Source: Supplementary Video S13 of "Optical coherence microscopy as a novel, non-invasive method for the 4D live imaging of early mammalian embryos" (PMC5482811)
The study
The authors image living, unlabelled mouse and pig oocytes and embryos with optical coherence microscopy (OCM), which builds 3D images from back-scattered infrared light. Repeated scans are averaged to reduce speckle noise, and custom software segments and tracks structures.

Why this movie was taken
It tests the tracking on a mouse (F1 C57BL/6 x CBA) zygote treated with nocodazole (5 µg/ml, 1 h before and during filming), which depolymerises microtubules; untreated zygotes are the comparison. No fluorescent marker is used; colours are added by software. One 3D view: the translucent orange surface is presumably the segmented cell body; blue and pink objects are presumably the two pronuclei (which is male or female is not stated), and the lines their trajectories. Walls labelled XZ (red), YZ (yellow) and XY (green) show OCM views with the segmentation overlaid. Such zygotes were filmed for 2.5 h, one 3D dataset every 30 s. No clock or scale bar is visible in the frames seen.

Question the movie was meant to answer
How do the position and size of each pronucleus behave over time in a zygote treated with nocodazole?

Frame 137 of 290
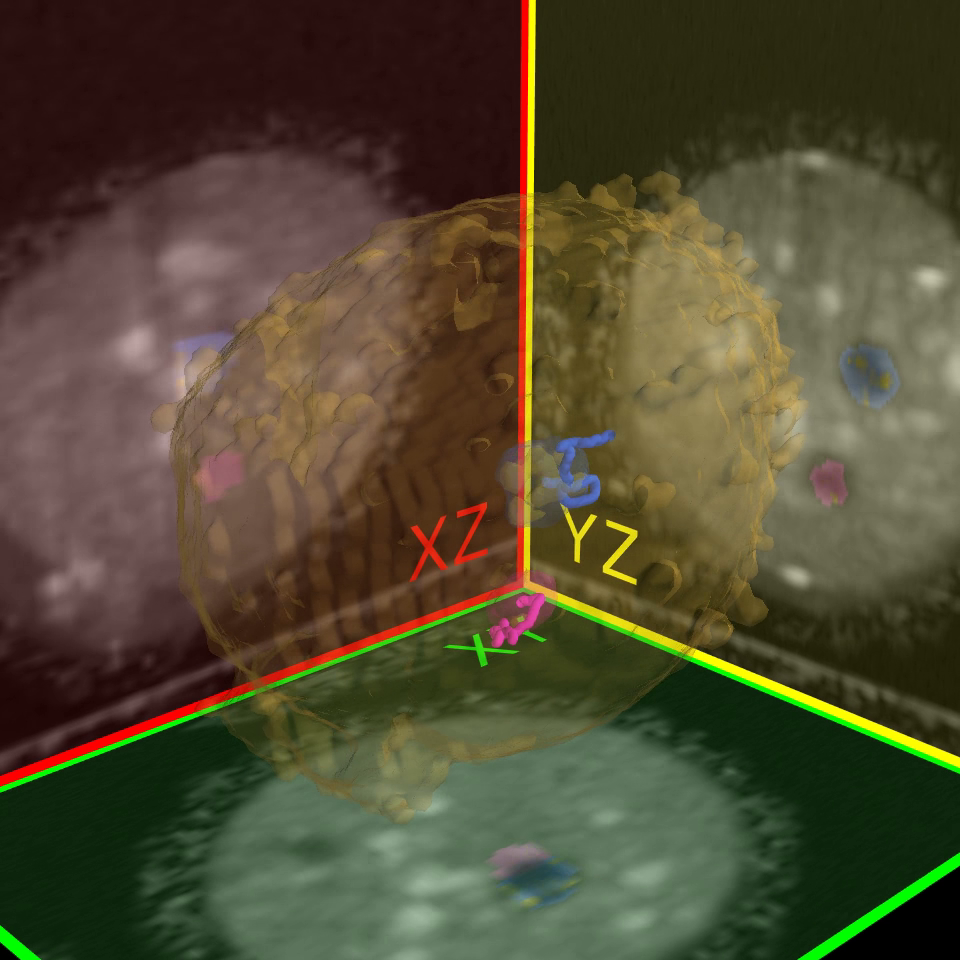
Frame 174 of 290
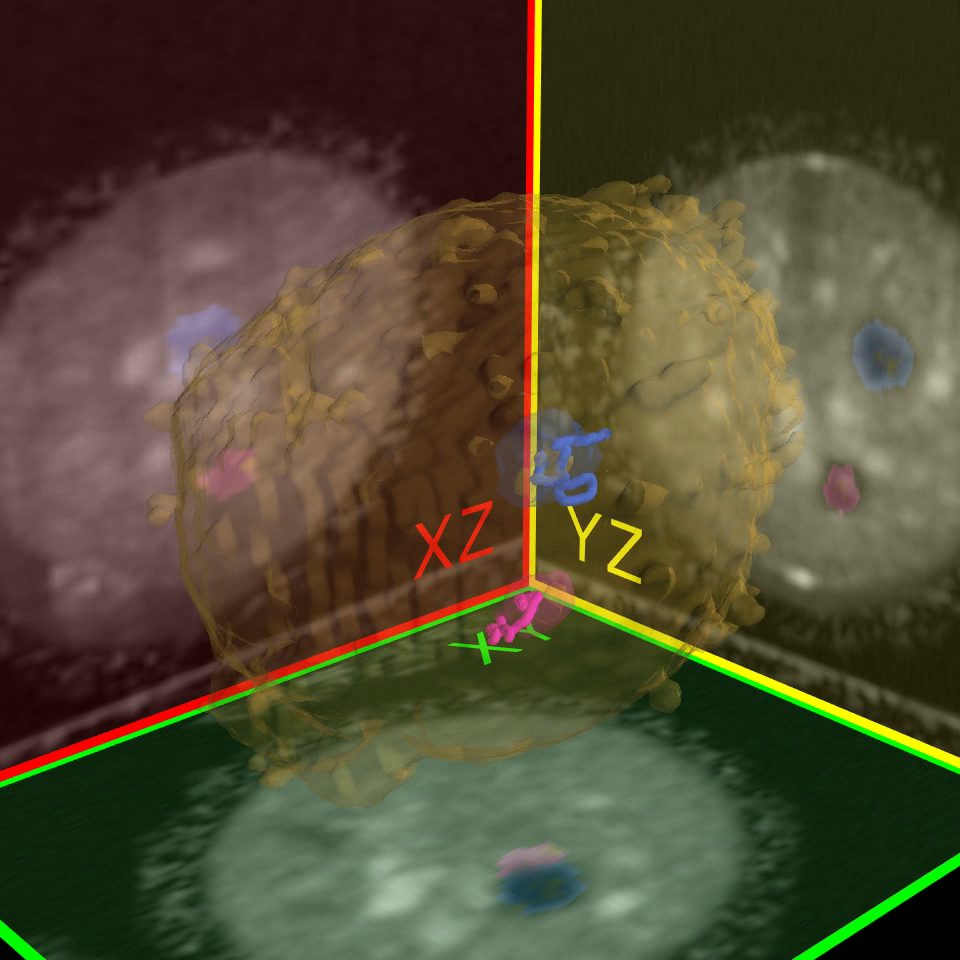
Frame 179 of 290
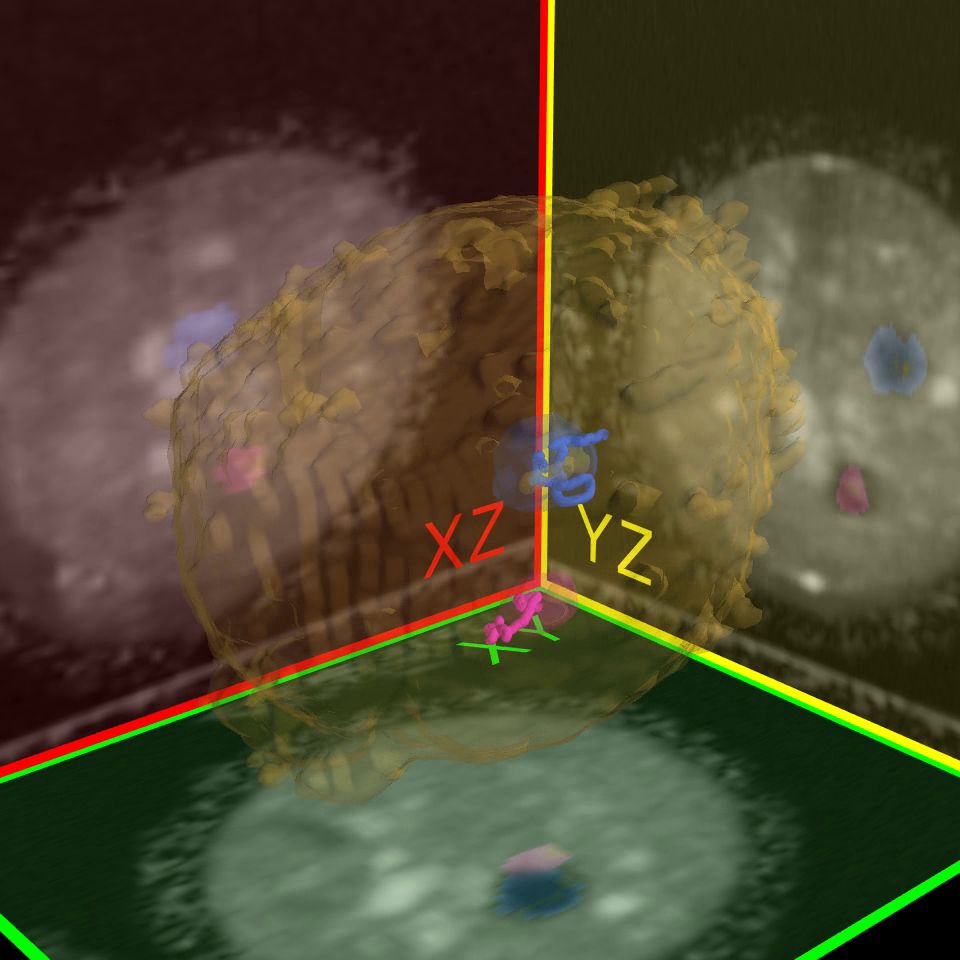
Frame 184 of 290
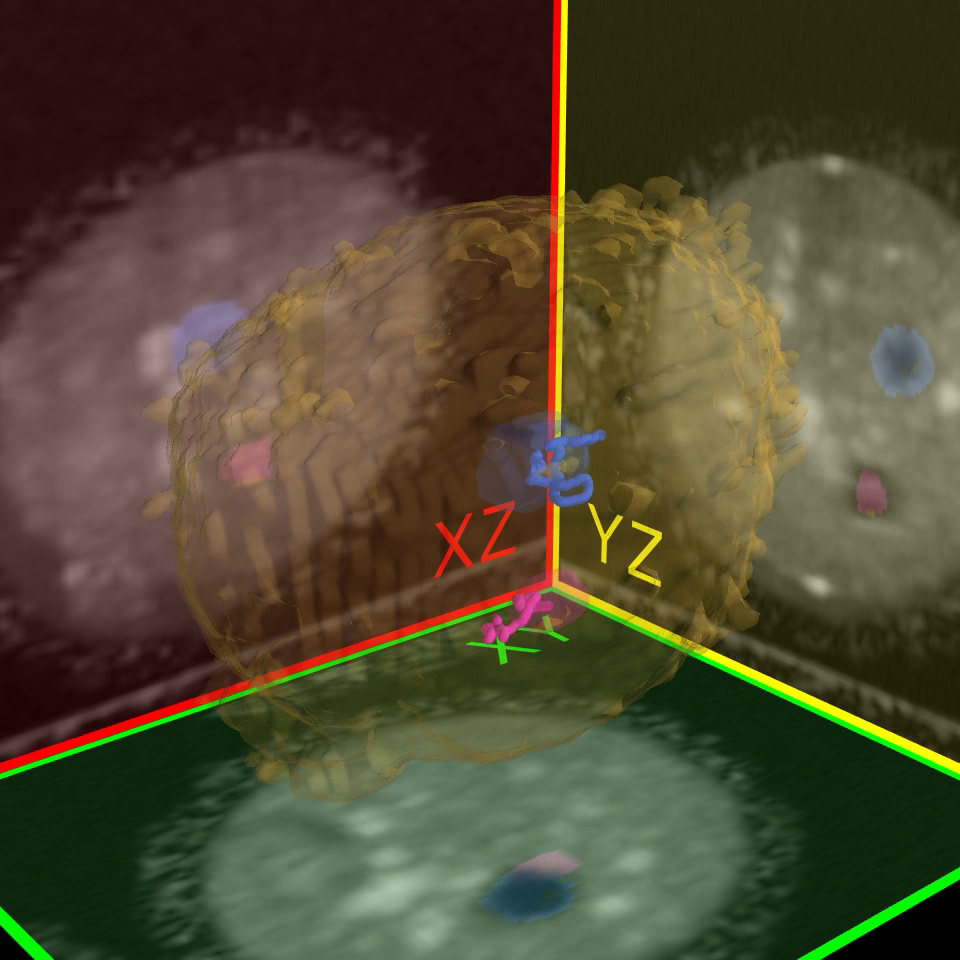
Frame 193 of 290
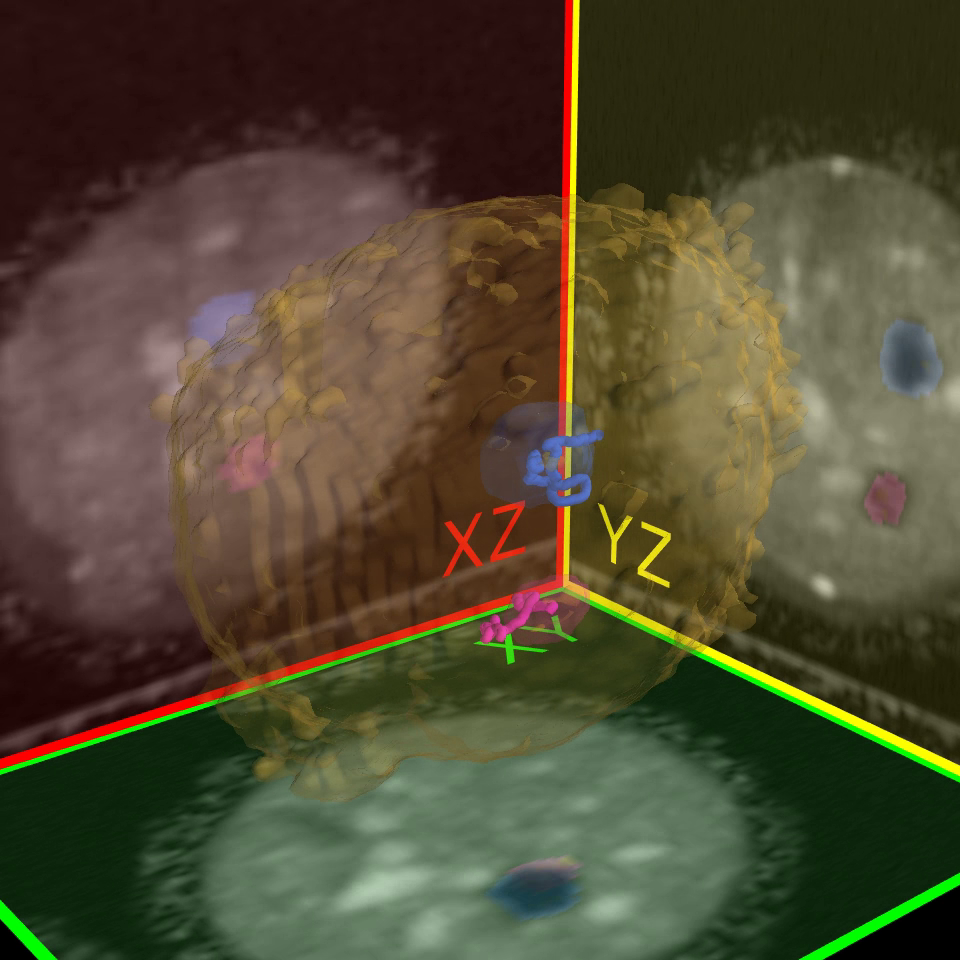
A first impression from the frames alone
Several foci inside the upper pronucleus give way to one axial pair that travels with it. Several pale foci lie inside the upper pronucleus around frames 132-157. A spot near its top, with a weaker one near its bottom, remains and is clearest in frames 268-290, moving with the climbing pronucleus. In normal zygotes small nucleolus precursor bodies fuse into larger ones (established). Alignment of the pair along the scan axis suggests the top and bottom faces of one smooth sphere, or of the nuclear envelope. If the former, label-free OCM would be reporting nucleolar fusion without microtubules.

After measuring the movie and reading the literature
Nucleolus precursors seem to merge despite nocodazole
In one pronucleus of one unlabelled mouse zygote treated with nocodazole, two small dark bodies appear to merge within about ten minutes into one larger body, marked by paired reflections that step from about 8 to 10 µm apart; whether the drug matters was not tested.

The finding says that several pale foci inside the upper pronucleus give way to one pair of spots along the scan axis, and asks whether the pair is one smooth nucleolus or the nuclear envelope.

What could not be tested comes first. Nothing labels nucleoli here, the sample was not tilted, and microtubule loss was not imaged. The spacing test failed in the control: 0 of 18 frames. The other nocodazole pronucleus could not be tracked. The claim therefore covers one pronucleus in one zygote.

The early foci in S13 are mainly the yellow software overlay for nucleoli, which marks regions darker than their surroundings. It fades from 11-16% of the profile in most sampled frames 132-156 to 0-1.4% late, presumably because a local threshold finds no contrast once the dark body fills the pronucleus. The overlay alone cannot count nucleoli.

The raw OCM in S12, matched frame for frame, shows a real change underneath. In frames 138-152 two dark bodies lie side by side, with spots above and below; the right pair is 7.7-7.8 µm apart. Between about 152 and 160 they give way to one dark core with one coaxial pair 10.0-10.2 µm apart. Pairs were found in 8 of 11 YZ and 6 of 8 XZ frames in 158-179, but in only 2 of 14 later ones.

Against a fixed inner body, spacing rose to 11.0 µm by frame 184 as the pronucleus grew, the core looks wider than deep, and the control male core thickened to 9.6 µm. For it, the pair stays shorter than the pronuclear axial chord (12.1-14.0 µm), and the top spot later lies inside the edge. The envelope could still explain the lower spot.

The best reading, about 70%, is coalescence of nucleolus precursor bodies. The paper itself assigns such reflections to the nucleolar surface (Fig. 2). Fusion, ripening and a body leaving the plane were not separated.

In the untreated zygote the male pronucleus changes similarly near frame 165 by kymograph; the female is less clear. One zygote per condition cannot show that the drug has no effect.

Fusion into one body is established in mouse zygotes (PMC6101414). Fig. 5a shows nucleoli forming in control without mention of fusion. A 2014 paper on the cytoskeleton in nucleolar fusion exists but was not opened. What is left as new is one label-free pair followed through one apparent merger. The decisive test is EGFP-NPM2 with OCM in several treated and control zygotes.

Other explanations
(a) Nuclear envelope reflections: about 10%. Against: from 160-170 the pair (10.0-10.2 µm) is shorter than the axial chord (12.1 YZ, 14.0 XZ), and later the top spot is 2-3 µm inside the edge. For: spacing rose as the pronucleus grew, the gap at the top in 165-185 is near the 1.9 µm axial resolution, and the lower spot is at the edge late, so it alone could be envelope. (b) Moving section plane or rotation: about 10%. Displayed planes move and one body could leave the plane; XZ and YZ agree on the final pair, but the whole volume was not available. (c) Dissolution or ripening rather than contact fusion: about 10%; not separable here. (d) Overlay artefact: explains the yellow early foci of S13 (about 95%), not the raw bodies in S12. (e) Speckle: under 3%; pairs persist over frames and two views.

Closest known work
Nearest opened: PMC6101414 (opened): EGFP-NPM2 live imaging of ICSI mouse zygotes in which a few small NPBs fuse to a single NPB. Same biology; differs by label, ICSI, and no microtubule drug in the passages read. PMC5482811 (source, opened): same optics and same reading of the paired reflection; does not follow pairs through a merger. PMC11065130 (opened): NPB review, no cytoskeleton test in the passages seen. Not opened: Lian et al. 2014, Biol Reprod 91:56, 'Role of cytoskeleton in regulating fusion of nucleoli: a study using the activated mouse oocyte model' (title seen as a reference; not found in PMC); from memory it found no effect of microtubule drugs, a lead only. Left as new: following a label-free specular pair through one apparent merger, in one pronucleus.

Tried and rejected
Yellow patches as bright foci or mask holes: rejected by caption and methods. Mask-based maxima missed the lower spots and found none at 162-168. Axial peak search and core script jumped to cytoplasm; only their 160-180 spacing agrees with a check. Lower pronucleus of the nocodazole zygote: tracking failed. S10 male: no pairs in 18 frames. Spacing in S13 frames 249-290 not converted to µm (perspective; S12 ends at 248 as decoded). Three searches for a microtubule test of NPB fusion did not return the 2014 paper. No tool calls remained for further tests at this revision.

